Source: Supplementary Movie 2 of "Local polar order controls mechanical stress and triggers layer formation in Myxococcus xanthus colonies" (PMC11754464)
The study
M. xanthus is a rod-shaped soil bacterium that glides on surfaces and from time to time reverses its direction. The authors measure cell orientation, velocity, polarity and force in thin colonies, and ask how they relate to the formation of new cell layers.

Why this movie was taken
It is a single-cell test of the polarity measurement. The strain is mglB::mVenus, which makes a fluorescent fusion of the protein MglB, on a 1.5% agarose pad with CTTYE nutrient medium, imaged at 25 °C. Left panel: lab frame, bright field, axes x and y in µm (field about 35 µm wide), clock in minutes. Right panel: enlarged view in the co-moving frame of the cell, with MglB shown in red. The pink arrow is the velocity of the cell; the small pink star is not explained. One frame every 15 s, from 0.25 to 69.25 min. Other dark objects in the field are not identified.

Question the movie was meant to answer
Where is MglB within the cell, and how does its distribution relate to the cell's direction of motion over time?

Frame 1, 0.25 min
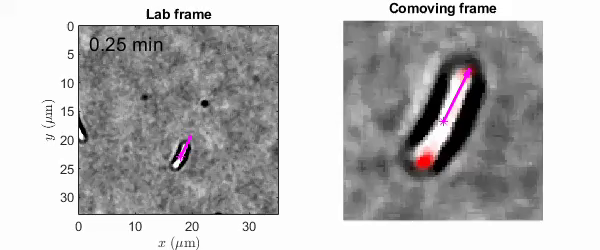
The system is one isolated *M. xanthus* cell, a rod about 5 µm long, whose front and rear are set by proteins that can swap poles rather than by its shape. In earlier work, the small GTPase MglA, in its GTP-bound form, gathers at the leading pole, where it activates type IV pili and helps assemble the Agl-Glt gliding complexes that push against the substrate along the cell body. MglB, working with RomY, makes MglA hydrolyse its GTP, so a large MglB cluster at the rear keeps active MglA away from that pole. Frz signalling can trigger a reversal, in which MglA and MglB exchange poles. Only MglB is labelled here, so MglA and the motors must be inferred. The test is whether MglB stays behind the cell as it moves and changes pole whenever direction changes.

At 0.25 min the cell is already polarized: MglB-mVenus forms a compact, bright cluster at one pole, while the velocity points toward the other, so the rich pole is the lagging one. A fainter patch marks the leading pole, so the asymmetry is strong but not absolute, as reported before for MglB. With no neighbour touching the cell, its polarity is probably maintained internally; one frame cannot show how stably.

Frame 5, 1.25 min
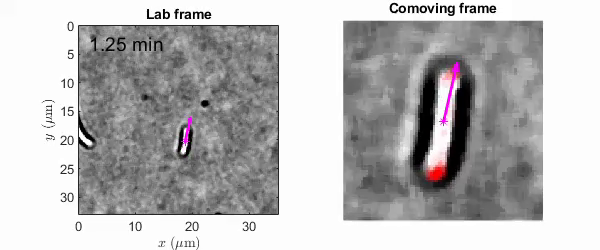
The cell keeps gliding in one direction with its polarity locked: it advances almost 3 µm in this minute at a nearly even pace, and the large MglB-mVenus cluster stays at the lagging pole throughout. This is a first sign that the asymmetry is stable and not a momentary accumulation. In earlier work, RomR and MglB reinforced each other's binding at the lagging pole, which could hold the cluster there even as individual molecules exchange. The faint leading-pole patch persists, with only small fluctuations, so MglB is not moving forward toward a reversal.

The speed, and the absence of a touching neighbour, fit Agl-Glt gliding, which works well for lone cells on firm agar; pili cannot be excluded. The cell also turns by about 15–20°, its flexible body swinging into line with the new heading. MglB keeps its pole through the turn, so steering here needs no polarity switch. A second rod, probably another cell, enters far away without contact.

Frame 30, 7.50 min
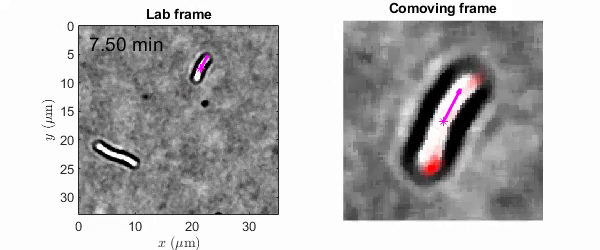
The cell keeps one polarity state for the whole interval, gliding about 13 µm (roughly 2 µm/min) without reversing while the large MglB-mVenus cluster stays at the lagging pole. The faint leading-pole patch flickers but never grows to rival it. Seven minutes without a switch is unremarkable, since isolated cells elsewhere reversed about every 8 min on average (PMC3459850).

Propulsion varies more than polarity: the velocity changes up to about 2.5-fold with no matching MglB redistribution. Polarity thus seems to set the direction, while speed probably depends on motor engagement and drag; tracking error over such short steps may add to the variation.

The cell passes close to a dark, immobile object without switching. Near the end its leading half bends and the rest starts to follow, as expected if the front picks the path. The distant rod is indeed another motile cell; it glides fully into view, then slows.

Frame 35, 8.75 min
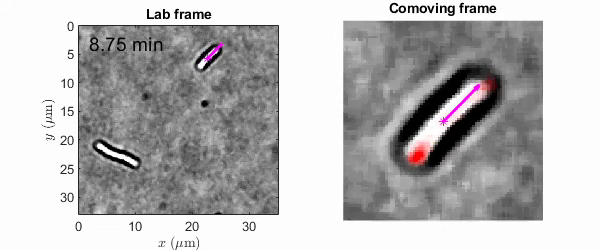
The cell completes the turn begun in the last interval without changing polarity: its body axis and velocity rotate together by nearly 20°, and the bend relaxes as the rear half swings into line behind the front. This supports the idea that the leading end picks the path and the flexible rod is drawn after it. The large MglB-mVenus cluster stays at the lagging pole throughout, and the leading-pole patch only flickers, so nothing points to a coming reversal.

The cell advances about 2 µm. Its speed dips slightly near 8.25 min, then rises by roughly half in the next 15 s and stays higher to the end, again with no matching MglB shift. Straightening may have helped, or more gliding complexes may have gripped the agar; the movie cannot distinguish these.

The distant cell barely moves, so motility differs between cells on the same pad; its polarity is not shown.

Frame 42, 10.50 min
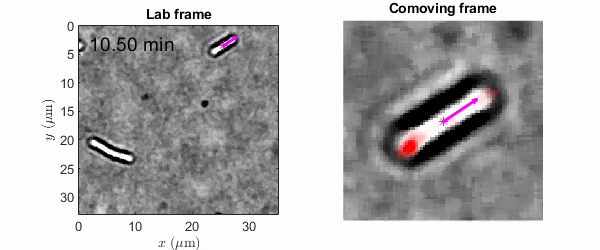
The cell keeps its polarity while its propulsion falters and recovers. The velocity drops by more than half at 9.00 min, then rises nearly threefold by 10.00 min before easing, but the large MglB-mVenus cluster stays at the lagging pole. The leading-pole patch looks slightly fuller during the slowdown and weaker later, a change no larger than its usual flicker. A reversal would need a lasting swap of the rich pole, so this was a stutter: probably a brief loss of gliding force or a rise in drag, with some tracking error possible.

Overall the cell advances 3–4 µm, about its earlier average pace, and turns by another 10–15° with the MglB-rich pole still trailing.

The distant cell, nearly still at first, creeps about 1 µm along its long axis toward the nearby field edge. If it entered there, it has reversed; its MglB is not shown. Another object, possibly a cell, appears at the field edge, far from the tracked one.

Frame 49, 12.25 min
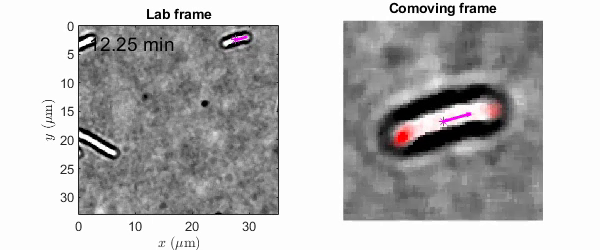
The cell still moves with its richest MglB-mVenus pole behind, but its MglB asymmetry weakens at the end of the interval. The lagging cluster stays large until 11.75 min, then looks smaller at 12.00 and 12.25 min, while the leading-pole patch becomes broader and stronger at 12.25 min. Bleaching alone would not raise the leading signal, so some MglB may be shifting forward, as an early polarity switch would require. Two frames barely exceed the usual flicker, and direction has not changed.

The cell advances only 2–2.5 µm, slower than before. Its velocity drops by more than half at 12.00 min and partly recovers 15 s later, perhaps as the front bends and drag rises; a link to MglB is unproven. The body turns by 15–20°, front first.

The distant cell backs about 3 µm out across the field edge, strengthening the case that it reversed. The edge object proves to be a rod, probably another cell gliding in.

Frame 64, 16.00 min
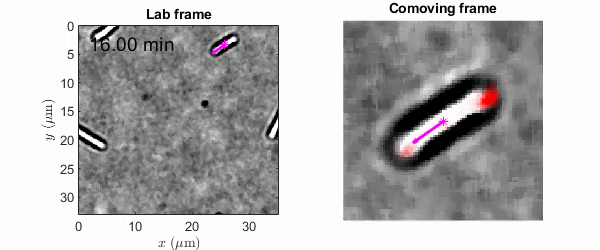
The cell reverses, and MglB swaps poles with it. At 12.75 min the large MglB-mVenus cluster is still at the old rear, and the front patch is weak again, so the 12.25 min increase was probably flicker. At 13.00 min the two poles are nearly equal, and by 13.25 min the large cluster is at the old front, with only a faint patch left behind. The cell meanwhile nearly stops, still creeping the old way at 13.50 min, and clear backward displacement appears only by 14.00 min. The MglB swap thus precedes the new motion by about half a minute, and the rich pole again trails.

A swap within about 30 s, with some signal along the body at 13.00 min, suits MglB unbinding, diffusing through the cytoplasm and rebinding. In earlier work MglA reached the lagging pole first, and its overlap there with MglB went with a pause that lasted until MglB had moved (PMC6876712); the near-stop fits, though MglA is not visible. With no touching neighbour, Frz signalling probably triggered the switch internally.

Speed builds until about 15.50 min, then eases. The new front bends first and the body follows, turning about 30°, so the former rear now steers. The cell moves back about 3 µm, within roughly 0.1 µm of its earlier path; a rod backing up over its own track would do this at first without any guidance.

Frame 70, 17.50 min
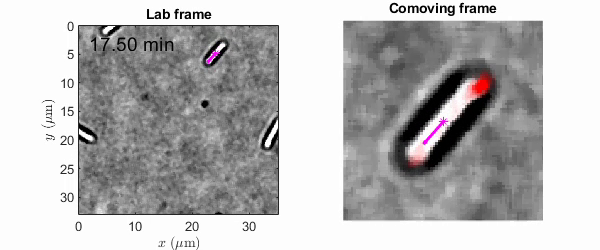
The cell settles into its new polarity: for more than three minutes since the reversal, the large MglB-mVenus cluster has stayed at the new lagging pole while the cell glides away from it. The swap therefore produced a stable state rather than a passing fluctuation. Faint MglB signal remains at the leading pole and briefly along the body, but varies only within its usual flicker. Probably RomR–MglB feedback has re-formed at this pole, excluding active MglA there; neither RomR nor MglA is visible.

The cell advances about 2 µm, more slowly than on its earlier long run. Its velocity rises and falls about twofold between neighbouring frames without a matching MglB change, again suggesting that polarity sets direction more than speed. The body turns another 10–15°: it curves, then largely straightens by 17.50 min, as if the rear follows the new front.

Other rods at the field edges move independently, two withdrawing and one entering, so there is no sign of coordinated reversals.

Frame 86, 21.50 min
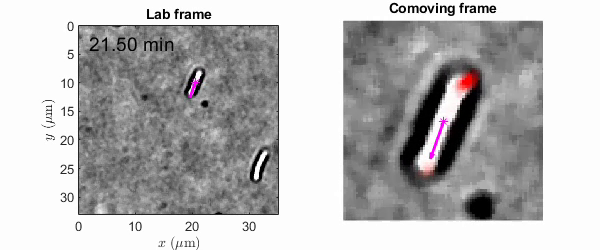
The cell holds its reversed polarity and travels about 6 µm, roughly 1.6 µm/min, a little faster than just after the reversal. The large MglB-mVenus cluster stays at the lagging pole, now about eight minutes after the swap, so the new state is as durable as the old one was over a similar time. The leading-pole patch only flickers.

The path weaves while polarity does not. The front swings one way by 18.25 min, back by 19.50 min and again the first way by 20.75 min; each time the body curves, then aligns behind it. Steering therefore seems to be a local matter at the leading end. These swings carry the cell about 0.5-0.7 µm off the path it laid down on the way out, and then back onto it by about 21 min. Rejoining after a real departure is more than a rod simply backing over its own track, so the cell may be following its own slime trail, which is not visible here.

Speed again varies about twofold without matching MglB changes. One neighbour glides about 5 µm fully into view as two others leave, still without contact.

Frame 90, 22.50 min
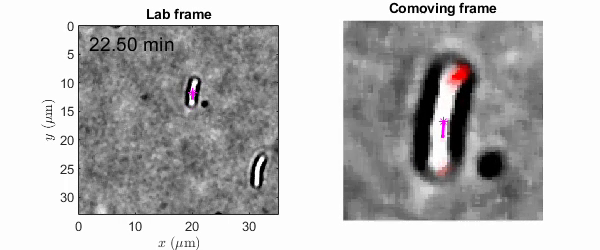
The cell keeps its polarity through a sharp loss of speed: the large MglB-mVenus cluster stays at the lagging pole even as the velocity falls to about a third between 22.25 and 22.50 min. Just before the drop, the cell had sped up. At the earlier reversal, near-arrest came with MglB already at the opposite pole; here there is no such swap, so this looks like another propulsion stutter, though one slow frame cannot exclude the start of an arrest. The leading-pole patch varies only within its usual flicker.

The cell advances about 1.7 µm and turns by roughly 15°, its front swinging first and leaving the body gently curved. It slows as its front draws level with the immobile object, but a gap remains, so direct obstruction is unlikely; local drag or fewer engaged gliding complexes could explain it, as could tracking error.

The neighbour glides about 1 µm along its own axis, still far away.

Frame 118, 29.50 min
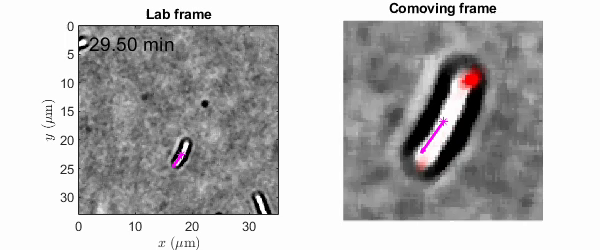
The cell keeps its polarity for the whole interval: the large MglB-mVenus cluster stays at the lagging pole as the cell glides about 11 µm, or 1.5 µm/min. The new state has now lasted about 16 minutes, longer than the run seen before the reversal, so if a clock paces reversals here it is not a strict one. The leading-pole patch only flickers.

The 22.50 min slowdown was indeed a stutter. Speed recovers by 23.75 min with no MglB swap and is high at 24.75 min, as the cell passes the immobile object without touching it, so the object does not block it. Velocity falls to about a quarter at 26.00 min and recovers at the next frame, so such dips are brief: lapses in motor grip or tracking error.

The gentle weaving of the path repeats the outbound one. The cell retraces it to within about 0.2 µm over some 10 µm, with nearly the same body angle at each place, until it is back where it was first seen. In other work gliding cells leave slime trails that cells may follow (PMC4880591), so this cell is probably following its own; no slime is visible. By 29.50 min it has turned further, the heading leading the body axis slightly, consistent with front-led steering.

Two neighbours glide along their own axes toward or across the field edges, independently and without contact.

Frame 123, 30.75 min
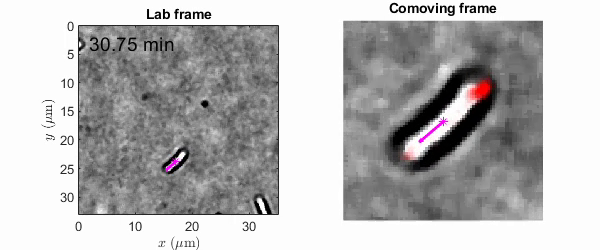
The cell keeps its polarity, now about 17 minutes after the reversal, while its body swings by about 20° into the turn begun earlier. The large MglB-mVenus cluster stays at the lagging pole, and the cell glides away from it by nearly 2 µm, close to its recent pace. Heading and body axis rotate almost together, leaving only a slight curve along the rod, as expected if the front guides the path and the rear follows. The cell now moves beyond the point where it was first seen, so its earlier path can no longer be compared.

Velocity falls to about a third at 29.75 min but recovers within 15 s and then stays nearly even. MglB does not leave its pole during this dip, and the leading-pole patch is, if anything, a little fainter, the opposite of what an early swap would give. This is probably another brief lapse in gliding force, or tracking error, rather than an aborted reversal.

The neighbours at the field edges shift by about 1 µm or less, still without contact.

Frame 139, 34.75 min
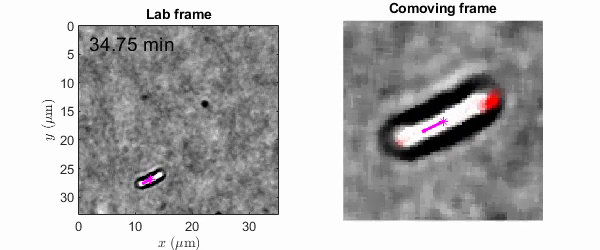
The cell still holds its reversed polarity, now about 21 minutes after the swap: the large MglB-mVenus cluster stays at the lagging pole as the cell glides another 5–6 µm, about 1.4 µm/min. The run is more than twice the average of about 8 min reported before (PMC3459850), so Frz signalling has probably stayed below the level that triggers a switch; a broad spread of run lengths would allow this by chance. Faint signal at the leading pole and along the body only flickers.

Propulsion stutters once: the velocity drops to about a quarter at 32.50 min and recovers in the next frame, with the rear cluster unchanged. Otherwise it stays fairly even and ends about a quarter lower than it began. Neither change comes with a shift of MglB, so a lapse in motor engagement, more drag or tracking error is likelier than a coming reversal.

The cell turns by nearly 20° in two steps, before 31.50 min and after 33.00 min. Heading and body axis rotate nearly together, as in its earlier gentle turns.

The neighbour withdraws across the field edge before 34.00 min, leaving the tracked cell without any visible contact.

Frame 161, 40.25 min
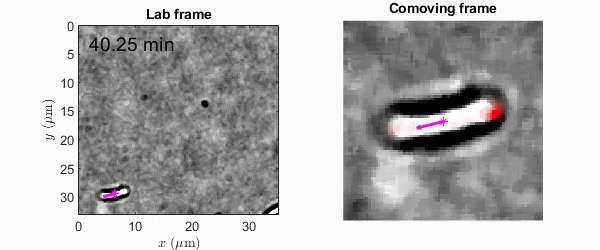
The cell keeps its reversed polarity, now almost 27 minutes after the swap, and glides about 7 µm further, near 1.3 µm/min. The large MglB-mVenus cluster stays at the lagging pole throughout. It dims by roughly a quarter, but without any gain at the other pole, so bleaching or focus is likelier than MglB moving forward. The leading-pole patch is a little fuller around 35.75 min and fades again, so it does not look like an attempted switch.

Velocity mostly varies about twofold. The exception is a surge in a single 15 s step at 37.00 min, more than double the usual velocity, with MglB still at the rear; several motors may have gripped together, or one step may be mistimed or mistracked.

Steering again works without MglB redistribution. The front bends one way by 36.50 min, and the body has straightened behind it by 38.50 min. The front then swings back, and by 40.25 min the leading half has turned about 20° while the rear half still lies closer to the old heading. This second turn comes beside an unidentified bright patch on the pad, so a local surface irregularity may have deflected the front; the movie cannot show that.

Another rod edges into view at the far corner from 37.50 min, without contact.

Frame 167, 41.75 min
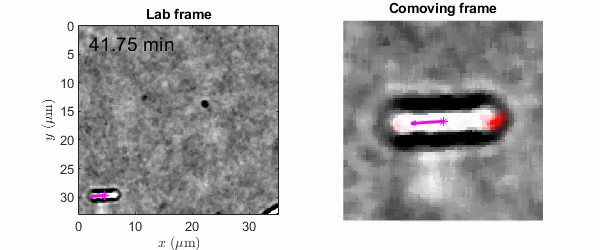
The cell completes the turn without changing polarity: its rear half swings by roughly 15° into line behind the front, and the bend present at 40.25 min has relaxed into a nearly straight rod by 41.75 min. The large MglB-mVenus cluster stays at the lagging pole, now about 28 minutes after the swap, while the leading-pole patch only flickers. The front again redirects first and the body follows, so turning needs no relocation of MglB.

The cell advances almost 2 µm, close to its recent pace. Velocity falls by about half at 40.50 min and recovers by 41.00 min with no matching MglB shift, probably a brief lapse in gliding force or a tracking error. The turn carries the heading away from the bright patch, which stays fixed as the cell slides alongside. This fits deflection by a surface irregularity, but the cell made similar turns elsewhere, so the patch need not be the cause.

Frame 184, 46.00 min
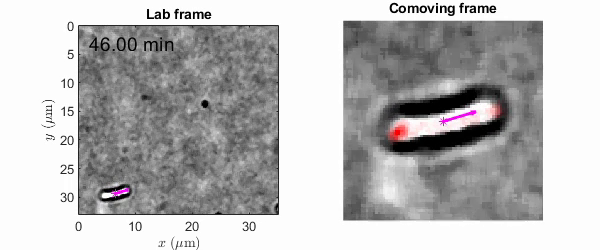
The cell reverses a second time, and MglB again swaps poles before the new motion starts. At 42.50 min the large MglB-mVenus cluster is still behind, but the front patch is fuller and velocity has halved. At 42.75 min both poles hold bright clusters, and by 43.00 min the old front is the richer one and the cell has stopped. It stays arrested for about a minute, creeps back from about 44.00 min and speeds up by 45.25 min, with a brief surge of about 4 µm/min just after 45.50 min. This order, the same as in the first reversal, suggests that polarity is reset first and the gliding machinery must then re-engage, probably as active MglA builds up at the new front. The pause outlasts the MglB swap itself, so MglB arrival alone does not restart the cell.

Some MglB lingers at the old rear during the arrest and is fainter by 44.50 min, so departure may trail arrival. The preceding run lasted about 30 minutes, against at least 13 before it, so reversal timing is irregular. No neighbour touches the cell, again favouring an internal trigger.

By 46.00 min the cell has moved back about 3 µm, its new front bending first as the axis turns about 15°, leaving the MglB-rich pole trailing.

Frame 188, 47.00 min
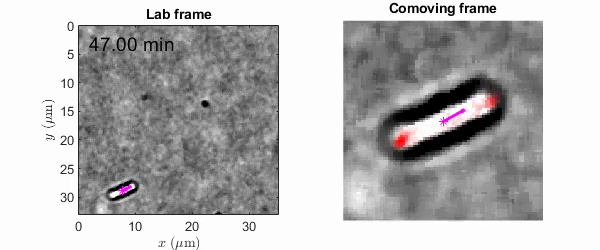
The cell settles into its third polarity state: four minutes after the second swap, the large MglB-mVenus cluster remains at the new lagging pole while the cell glides away from it by about 1.5 µm. Gliding has thus resumed at no less than the pace before the reversal, so the motors have probably re-engaged fully. Velocity varies modestly and is about a third lower at 47.00 min than at the start. The leading-pole patch looks somewhat fuller in the last two frames, but the rear cluster does not shrink, so this is more likely flicker than a new switch.

The body axis turns another 10–15°, and the curve left by the front's earlier swing largely straightens as the rear falls into line. The former rear therefore steers, as after the first reversal. The cell passes back by the bright patch along its inbound path, to within about 0.1 µm, with nearly the same body angle at each place. It may be held there by its own slime trail, which is not visible, though the first cell length could be retraced by simply backing up.

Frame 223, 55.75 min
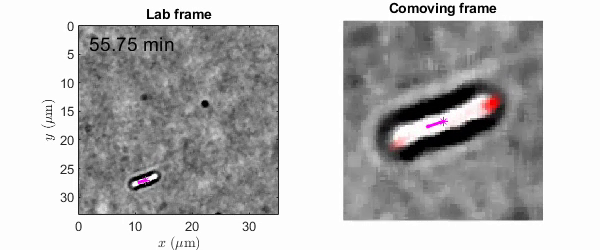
The cell nearly loses its polarity once without turning, then reverses a third time. From about 49.50 min the leading-pole patch grows, and at 50.75–51.00 min the two poles hold about equal MglB-mVenus, with extra signal along the body. Yet the cell keeps gliding the same way, and by 51.25 min the front has faded and the rear is dominant again. MglB parity is therefore not enough to reverse the cell; this looks like an aborted switch, probably because too little active MglA reached the rear.

After about 5.5 µm of forward gliding by 52.75 min, at roughly 1 µm/min, the front fills again. The poles are near parity at 53.00–53.25 min while the cell still creeps forward, and signal along the body peaks at 53.25 min, as expected for MglB in transit through the cytoplasm. By 53.50 min the old front is richer and the cell is at its turning point; by 54.00 min it has moved backward. The shift again comes before the new motion, but without the long arrest of the second reversal and with much MglB still at the old rear, which fades to a faint patch by 55.75 min as backward gliding quickens. Arrival thus precedes full departure.

This run lasted only about 10 minutes, after one of about 30, still without a touching neighbour: reversal timing is irregular, and the trigger is probably internal Frz signalling. The cell retraces its path in both directions. By 55.75 min it has backed up about 2 µm and its axis has turned by slightly under 10°.

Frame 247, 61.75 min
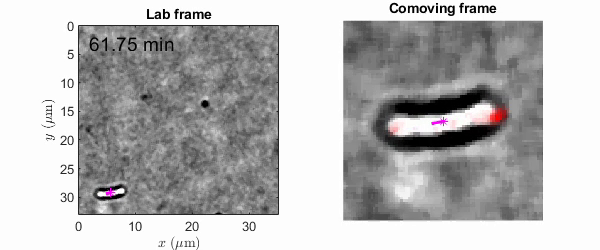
The cell holds its fourth polarity state: about eight minutes after the third swap, the large MglB-mVenus cluster still sits at the lagging pole, and the cell has glided about 6 µm away from it. The clearing of the new front has therefore lasted, although a faint leading-pole patch remains and flickers. One surge in a single 15 s step at 57.00 min, more than double the usual velocity, leaves MglB unchanged.

The cell first swings about 10° one way by 57.75 min. Its front then bends back beside the bright patch from 59.75 min, and the axis turns by roughly 15–20°, with the rear still curved toward the old heading. The cell made a similar turn here near 40 min, gliding the same way. In fact it follows both of its earlier passes to within about 0.2–0.4 µm, with nearly the same body angle at each place. Both bends therefore belong to one shared track, which favours the cell's own slime trail as the guide, although no slime is visible and a surface irregularity could have shaped the first pass.

Gliding slows after this turn: velocity at 60.75 and 61.75 min is less than half that at 59.75 min. MglB has not swapped, so higher drag or weaker motor engagement is likelier than a reversal under way.

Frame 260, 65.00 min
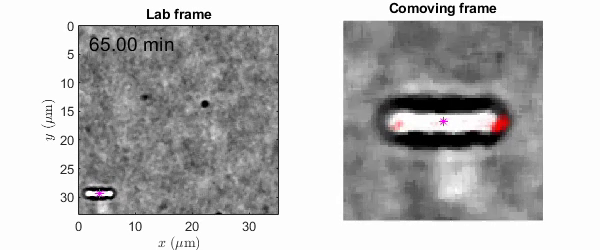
The cell keeps its fourth polarity state while its gliding weakens. It advances only about 2 µm in just over three minutes, roughly 0.6 µm/min, and its measured velocity falls to almost zero at 65.00 min. The large MglB-mVenus cluster stays at the lagging pole, now more than 11 minutes after it swapped. The leading-pole patch flickers, and at 65.00 min it is no fuller than before.

In the first two reversals, near-arrest came with MglB already at the opposite pole. Here the poles have not exchanged, so loss of motor grip or higher drag is likelier, although one arrested frame cannot exclude the start of a reversal. The cell still slid forward past the bright patch between 64.50 and 65.00 min, so the halt is very recent.

The turn also ends: the curved rear swings into line by about 64 min, leaving a straight rod rotated by roughly 10°. The rear again follows the front, with no MglB relocation.

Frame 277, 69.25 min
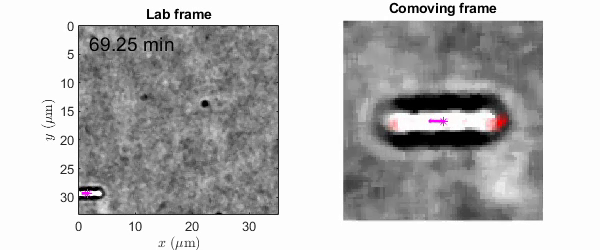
The cell resumes gliding without exchanging its poles, so the halt at 65.00 min was a stutter and not the start of a fourth reversal. The cell creeps on at 65.75 min, nearly stops again at 66.00 and 66.50 min, then keeps a steadier velocity from 67.25 min in the same direction. The large MglB-mVenus cluster stays at the lagging pole throughout, almost 16 minutes after it swapped, and the leading-pole patch only flickers. Arrest alone therefore does not signal a polarity switch.

The cell advances only about 2 µm, roughly 0.5 µm/min, a quarter of its early pace. The slowest stretch comes within a few tenths of a micrometre of the place where it turned back at 43–44 min, so it may be reaching the end of its own track; weaker motor engagement, pad drying or light stress could equally explain the slowing. The cell is also gliding into the field edge, which makes the last velocities less certain.

Over the whole movie, MglB answers the polarity question for this cell: it is richest at the rear during nearly all sustained gliding and changed pole at all three reversals, each time shifting before backward motion. Near 51 min, however, the poles were briefly equal without a reversal. MglB thus usually reports direction, but not speed or steering.

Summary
An *M. xanthus* cell has no fixed front. In earlier work, active MglA promoted motility at the leading pole, while MglB, with RomY, inactivated MglA at the rear. Only MglB is visible here.

From 0.25 to 12.75 min the cell glided at up to about 2 µm/min with the large MglB cluster behind and a faint patch in front. It then reversed three times: at about 13–14 min, 43–44 min and 53.5 min. Each time the large cluster changed pole, and the former rear became the front and began to steer. The runs between reversals lasted about 30 and 10 minutes, so timing was irregular. Near 51 min the two poles held equal MglB for about half a minute, but the cell kept gliding and the rear cluster recovered. With no neighbour touching the cell, internal Frz signalling probably triggered the switches.

During runs the front usually bent first and the body followed, with no MglB swap, and after each reversal the cell retraced its own path. Gliding slowed to about 0.5 µm/min by the end, and near-arrests around 65–66.5 min passed without a reversal.

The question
MglB sits at both poles but is much richer at the lagging one during nearly all sustained gliding, and the rich pole changes with every reversal. The movie answers this clearly for one cell. The rich pole trails one heading at 0.25 and 12.25 min, the opposite end trails at 29.50 min, and the poles have exchanged again by 46.00 and 69.25 min. There are two exceptions. During the switch itself, at 13.25 and 43.00 min, MglB has already moved to the old front while the cell creeps the old way or stands still. And at 50.75–51.00 min the poles are equal during forward gliding. MglB reports direction, not speed. One cell cannot show how general this is, and the movie does not test causation.

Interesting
1. The MglB shift precedes backward motion in all three reversals, but the delay differs: about half a minute, a minute with full arrest, and 15–30 s with much MglB still at the old rear. Parity near 51 min led to no reversal at all. Polarity may need MglA to move as well before the motors restart; earlier work linked the pause to MglA and MglB sharing a pole (PMC6876712). The order is fairly sure, the cause is not. Test: image MglA, MglB and a gliding-motor protein together every 1–2 s.

2. The cell nearly halts around 65–66.5 min without a swap, and its pace falls about fourfold over the movie. Force output may vary independently of polarity, through motor engagement, drag, pad drying or light stress. The slowing is clear; brief dips and single-step surges could be tracking error. Test: vary light dose and pad humidity, and image AglZ.

3. After each reversal the cell retraces its path, mostly to within about 0.2 µm, for about 15 µm after the first; near 18–20 min it strays by over 0.5 µm and rejoins. The repeated turn beside the bright patch near 40 and 60 min is part of this track. Its own slime trail is the likeliest guide, as trails left by gliding cells may be followed (PMC4880591). The retracing is clear, the cause is not seen. Test: label slime, or transfer cells to fresh agar between passes.

